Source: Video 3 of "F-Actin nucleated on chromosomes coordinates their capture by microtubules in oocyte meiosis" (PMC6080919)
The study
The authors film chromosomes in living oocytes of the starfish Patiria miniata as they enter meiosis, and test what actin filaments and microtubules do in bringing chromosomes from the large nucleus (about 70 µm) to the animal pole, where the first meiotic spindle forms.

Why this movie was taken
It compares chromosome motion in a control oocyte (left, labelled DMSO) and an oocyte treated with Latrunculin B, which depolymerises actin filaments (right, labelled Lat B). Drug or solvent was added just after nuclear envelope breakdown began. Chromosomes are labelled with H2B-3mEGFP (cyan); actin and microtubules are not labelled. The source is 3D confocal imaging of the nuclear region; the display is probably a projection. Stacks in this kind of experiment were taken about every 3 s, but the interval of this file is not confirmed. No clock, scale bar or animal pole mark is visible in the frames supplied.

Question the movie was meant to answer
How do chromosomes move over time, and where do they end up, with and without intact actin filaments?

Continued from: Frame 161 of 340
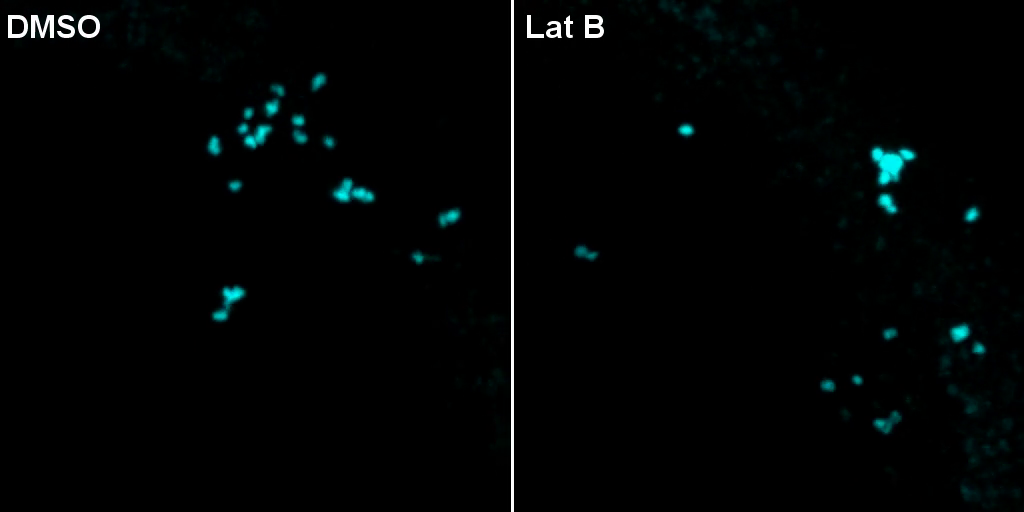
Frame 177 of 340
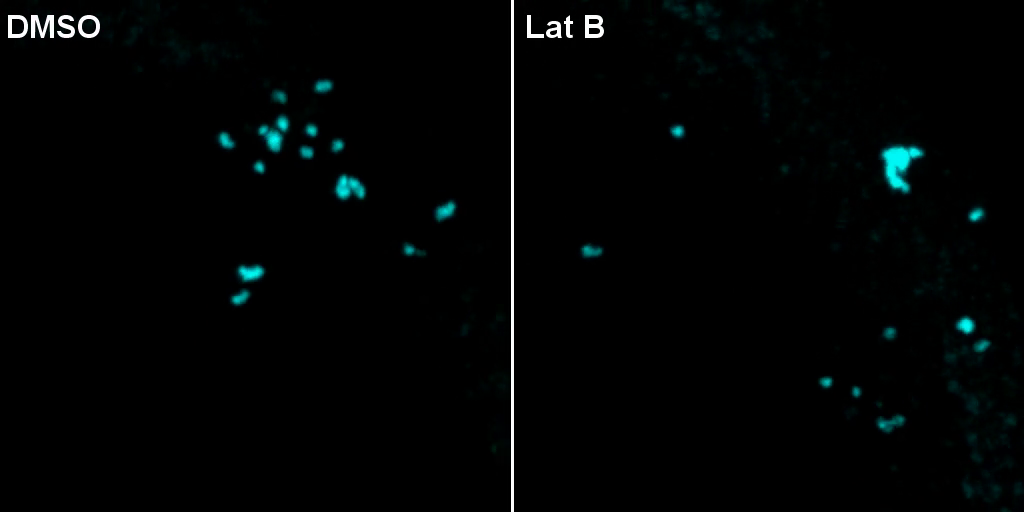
The control oocyte keeps its whole chromosome set converging, whereas the oocyte without intact actin filaments finishes one capture and recruits nothing more. In DMSO, the isolated clump and the lone chromosome on the outer flank travel farthest, at a steady pace. The inner chromosomes move less and the far-side pair creeps in from the opposite direction. This position-graded motion still fits actin contraction. The isolated clump also resolves into two bodies: a thin H2B link stretches, then disappears. These were probably two chromosomes briefly stuck or entangled and pulled at slightly different rates. Several main-group chromosomes pack closer together, but no fast microtubule-like run appears.

In Lat B, the two late recruits merge with the cluster early in the interval, then its protruding lobe folds in, as expected if microtubules hold these chromosomes at a shared site. The rest mostly stall: the distant single chromosome drifts away, one opposite-flank body retreats, and the outermost pair gains little. Most of them lie about 30 µm or more from the cluster in projection, so being beyond microtubule reach is the likeliest reason. It does not clearly apply to the nearest, only about 16 µm away unless depth separates it more.

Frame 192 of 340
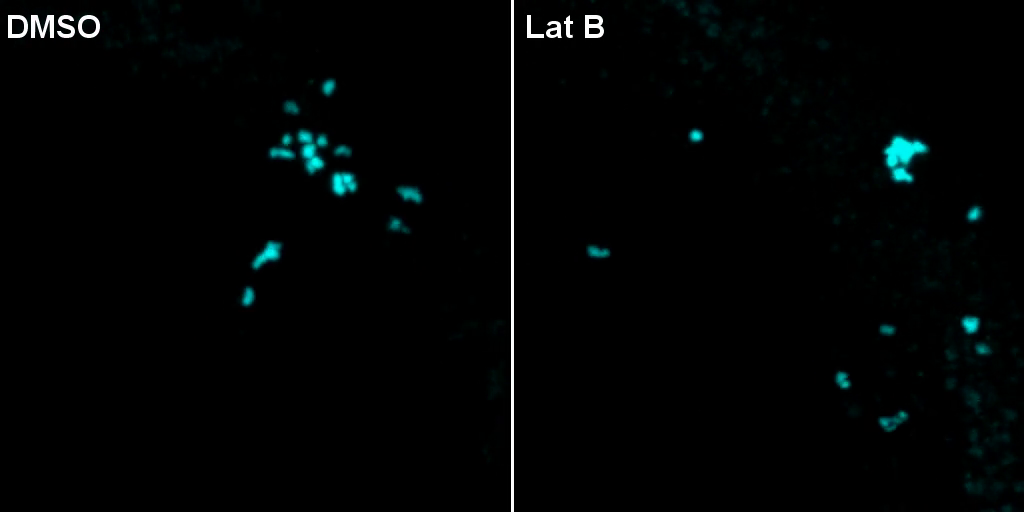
The DMSO oocyte now gathers its chromosomes faster and less uniformly. The lone outer-flank chromosome runs straight into the main group, accelerating and stretching along its path, and a smaller one ahead of it joins the inner bodies, fastest midway. The far-side pair also speeds up from the opposite direction. The isolated pair stalls, then advances late, its leading body elongating toward the group while the trailing one lags. The steady, position-graded pace I described no longer holds, since these farthest bodies now travel less than the flank ones. Microtubules are probably beginning to capture and pull chromosomes delivered within reach, though uneven contraction of the actin network remains possible.

The Lat B oocyte recruits nothing more. Its cluster folds into a tighter mass, as expected if microtubules hold it together, while the outlying chromosomes stay stranded. The distant single chromosome drifts back inward, and two small opposite-flank bodies become unresolvable from each other, without nearing the cluster. Lying out of microtubule reach still explains most of them, but the nearest stays put although it seems close enough, so failed attachment or hidden depth is needed there.

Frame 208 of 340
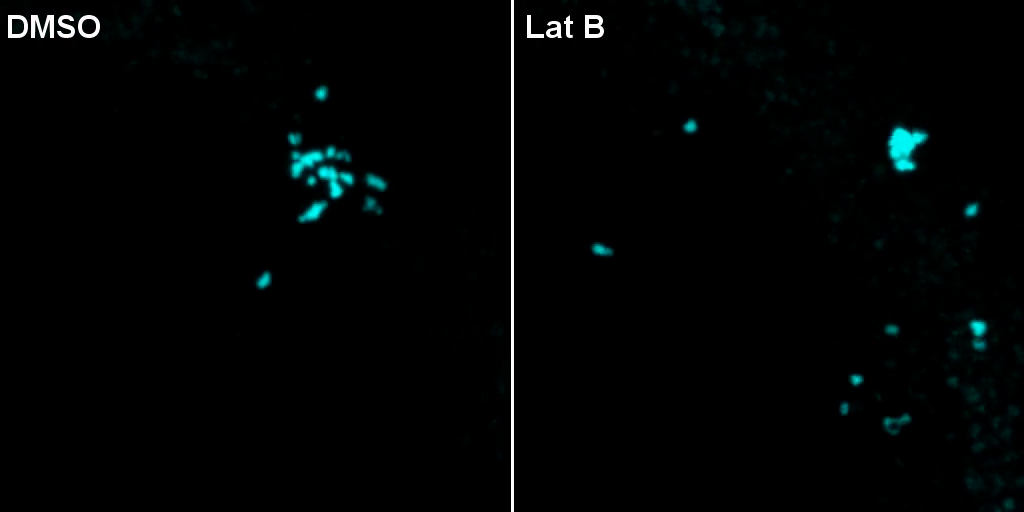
The DMSO oocyte now runs one member of its isolated pair in toward the main group. This body travels farthest, covering well over twice its partner's distance; it stretches along its path, speeds up somewhat and ends just short of the group. The partner hesitates, then advances late, so neighbours that once moved together are now separated. Microtubule capture of the leading body explains this better than uniform actin contraction, although uneven contraction remains possible. The far-side pair and a small outer-flank body also converge from other directions, while main-group chromosomes rotate and pack closer, without forming an evident spindle array.

The Lat B oocyte holds its captured cluster, which becomes more compact, but gathers no outlying chromosome. Two distant bodies shift slightly in different directions, one of them away. The opposite-flank bodies that had become unresolvable separate again, so they had probably only overlapped or touched. Stranding beyond microtubule reach still fits all but the nearest body.

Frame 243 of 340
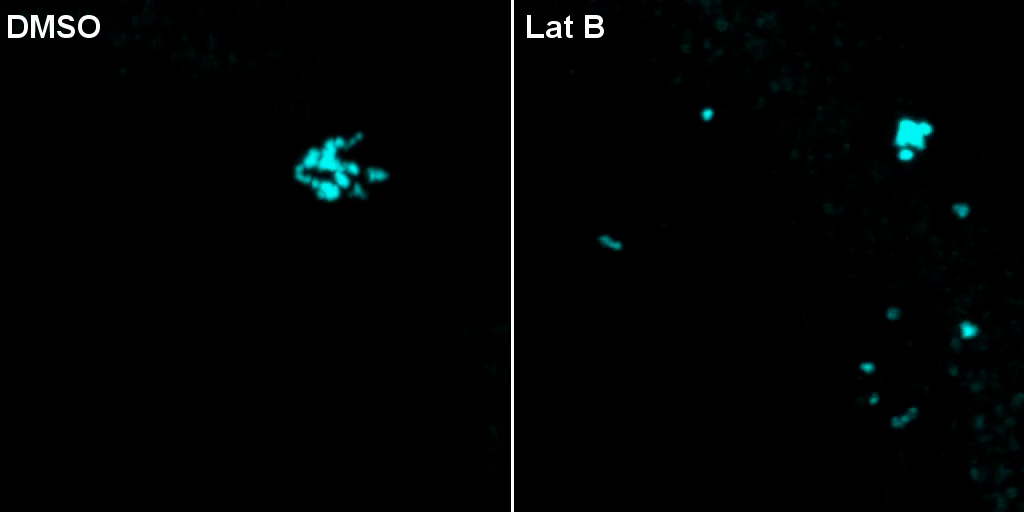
The DMSO oocyte finishes gathering its chromosomes: every visible one now lies in a single loose group. The leading member of the isolated pair joins first. Its partner advances, stalls, then crosses most of the remaining gap in one fast run before merging. A lone chromosome on the opposite side shifts slightly outward, then comes in with increasing speed and joins last. A pause followed by a sudden run, beside a group that barely moves, fits microtubule capture of chromosomes that actin contraction had probably brought within reach. No aligned spindle array is evident yet.

The Lat B oocyte keeps its compact cluster, which edges onward with one chromosome budding at its margin, but leaves about eight bodies stranded. Several opposite-flank bodies creep toward it, the farthest-moving covering only about a third of the DMSO runner's distance, and none arrives. The distant single chromosome again wanders, and a small body swings around its larger neighbour until they cannot be resolved. Slow flow or drift explains these movements better than capture.

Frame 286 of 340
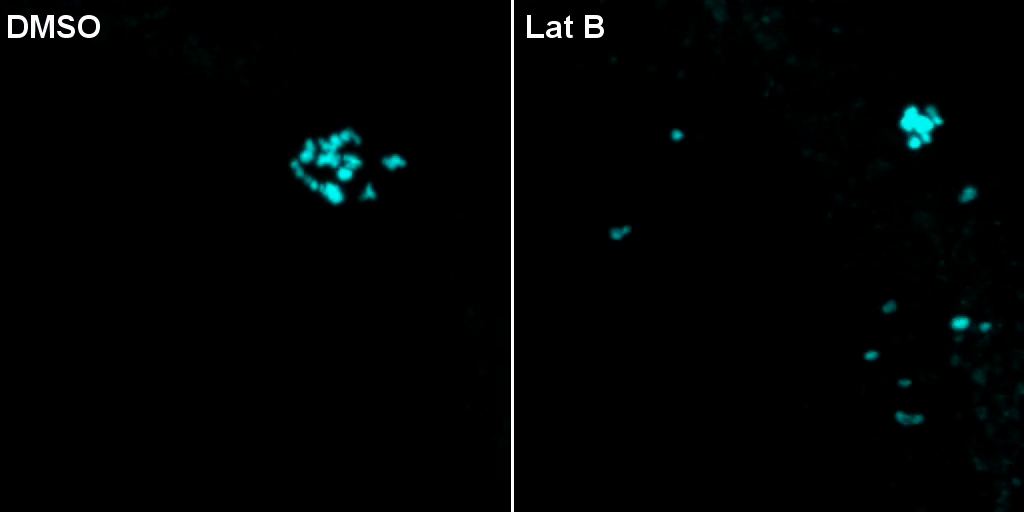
The DMSO oocyte has stopped gathering and is now rearranging a complete chromosome set. Individual bodies become easier to resolve, several line up along one edge of the group, and two on the opposite side edge slowly outward without being lost. Such loosening probably reflects microtubules sorting and orienting captured bivalents as a spindle begins to form, though rotation in depth could also open the group in projection. No clear metaphase plate is present.

The Lat B oocyte likewise loosens its captured cluster, with small lobes separating at the margins, so these chromosomes had not fused into one mass. It recruits no new member. The nearest body follows, but the cluster edges onward too, so the gap barely closes. The opposite-flank bodies creep the same way, probably by shared drift, and the pair I could not resolve separates again. The distant single chromosome moves away, mostly late. About nine bodies remain stranded, so extra time has not substituted for actin-dependent gathering.

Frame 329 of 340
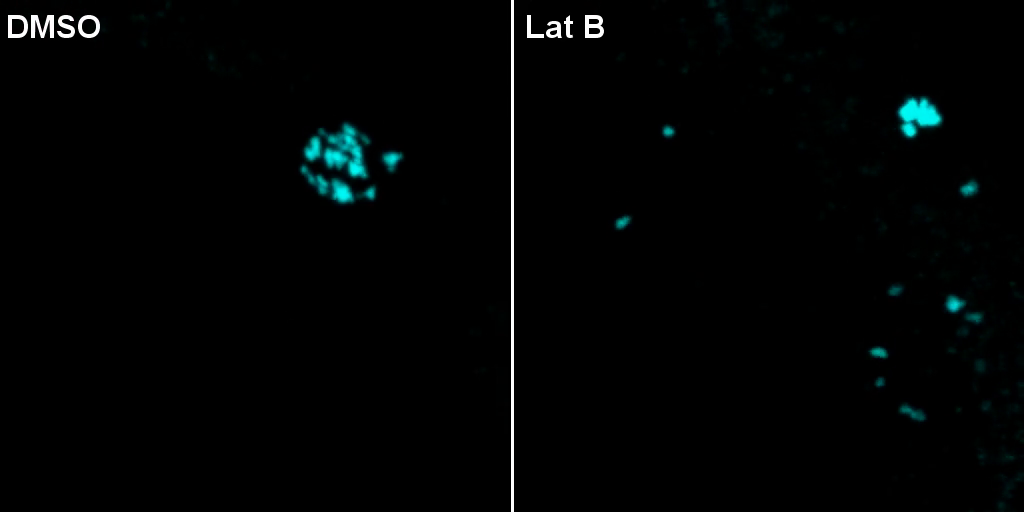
The two oocytes have now settled into different outcomes: the control holds a complete chromosome set, whereas the one without intact actin filaments keeps about nine bodies stranded. In DMSO, the group becomes slightly rounder as its far edge moves inward, and one of the two bodies that had edged outward now sits almost against the margin. The loosening I described has therefore not continued. Individual chromosomes stay resolvable and turn in place, probably as microtubules orient bivalents in an immature spindle, although no metaphase plate is visible.

In Lat B, the captured cluster edges onward and folds in its side lobes, leaving one chromosome budding at its trailing edge. The nearest stranded body advances less, so its gap widens slightly. Several opposite-flank bodies creep in the cluster's direction by amounts similar to its own advance, which fits shared drift. One small body swings sideways past a neighbour, and the distant single chromosome wanders. With no sustained run into the cluster, microtubules still appear unable to replace actin-dependent delivery from afar.

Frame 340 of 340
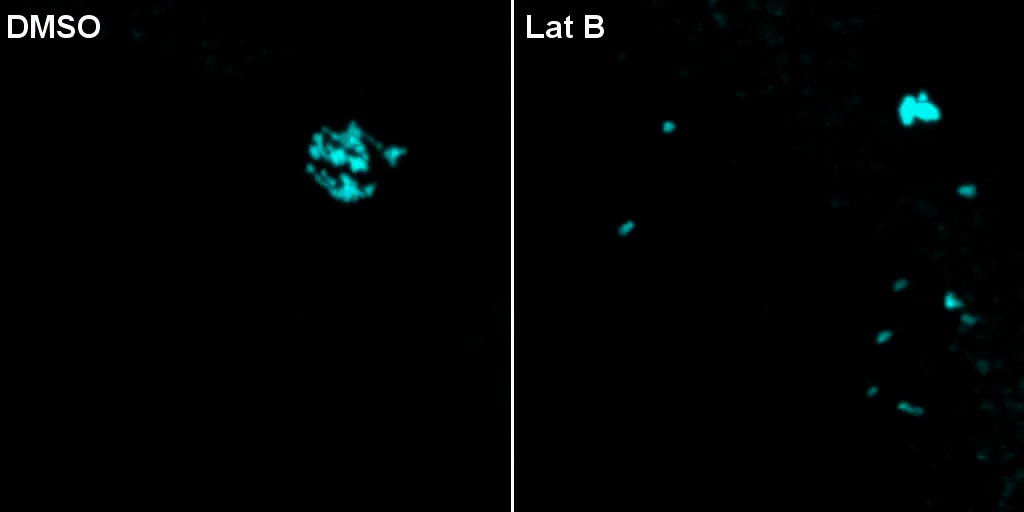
The movie ends with the control's whole chromosome set in one loose group, while the oocyte without intact actin filaments still has about nine bodies stranded. In DMSO, the chromosomes keep rearranging within the group. A thin H2B strand becomes visible late between its edge and the body lying just outside, perhaps chromatin stretched by opposing microtubule pulls, though overlap in projection could mimic a link. No metaphase plate forms.

In Lat B, the cluster's trailing chromosome folds in early, and a small lobe becomes distinct at the leading edge, so captured chromosomes still shift individually. The nearest stranded body stays behind. One opposite-flank chromosome advances most, in two short moves separated by a stall, while a smaller neighbour retreats, so shared drift alone does not explain them. None arrives. Within this pair of oocytes, microtubules probably gather nearby chromosomes, but distant ones appear to need actin filaments.

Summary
Starfish oocytes leaving prophase arrest must collect chromosomes scattered through a huge nucleus. A contracting actin network is known to carry them toward the spindle (PMC5788506). Neither actin nor microtubules are labelled here, so I infer both from H2B motion. If frames are 3 s apart (unconfirmed), the movie spans about 17 min.

Both oocytes start dispersed, lose their nuclear H2B haze soon after the start, and their presumed nucleoli disappear by about frame 60. The DMSO oocyte then gathers chromosomes slowly and smoothly, distant ones generally approaching most. Its rate of convergence rises from about 0.25 to 0.9% per frame by frame 177, as earlier work found when pairs approach at constant speed (PMC5788506). After short hops near 146–162, sustained individual runs begin at about 177–192, probably through microtubule capture. All visible chromosomes are gathered by frame 243 and rearrange without forming a metaphase plate.

The Lat B oocyte converges like the control until about frame 23, then up to three times faster from 35–48. This probably reflects residual actin contracting as it disassembles. That motion fragments and ends by about 72. Separate runs toward the probable cortical side then build a cluster by 134, which takes its last recruits by 177. About nine bodies remain stranded at frame 340.

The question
With intact actin, chromosomes first converge together, then make faster individual runs, ending in one complete loose group (frames 1–177, 177–243, 340). With Lat B, a brief inward collapse (23–72) is followed by independent recruitment of some chromosomes into a compact cluster (72–177), while the others wander, creep or stall and never arrive (340).

The movie answers clearly where chromosomes end up in these two oocytes, and partly how they move. Actin filaments appear necessary for complete gathering, whereas some nearby chromosomes can gather without them. Taking the nucleus as 70 µm wide, the last recruits began within about 22 µm of the cluster in projection; all but one of those left behind were at least 29 µm away, which fits limited microtubule reach. Assigning phases to actin or microtubules remains inference. One oocyte per condition, a probable projection, no marked pole and early residual actin limit the conclusion.

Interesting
1. *Earlier directed runs without actin.* Lat B chromosomes run toward the probable pole from about frames 72–100, whereas sustained DMSO runs wait until about 177–192. Intact actin may delay or synchronise capture, perhaps by shielding chromosomes: another recording from this study shows bright F-actin patches on control chromosomes until they gather, and almost none persisting with Lat B. Starting distances could also explain it. Moderate confidence; image actin, microtubules and kinetochores together, and add Lat B at different times.

2. *Faster collapse just after Lat B.* Chromosomes in Lat B briefly converge faster than the control. Acute latrunculin speeds contraction of an existing starfish network about threefold (PMC5788506), and residual F-actin collapses in the companion Lat B oocyte, so early inward motion is not proof of microtubule pulling. Moderate confidence; label F-actin in this assay, or add nocodazole as well.

3. *A near chromosome left behind.* One Lat B body stays about 15–16 µm from the cluster to the end, closer than some that were captured. Depth may hide a longer distance, or it may have failed to attach. Low confidence; measure 3D distances and kinetochore attachment.

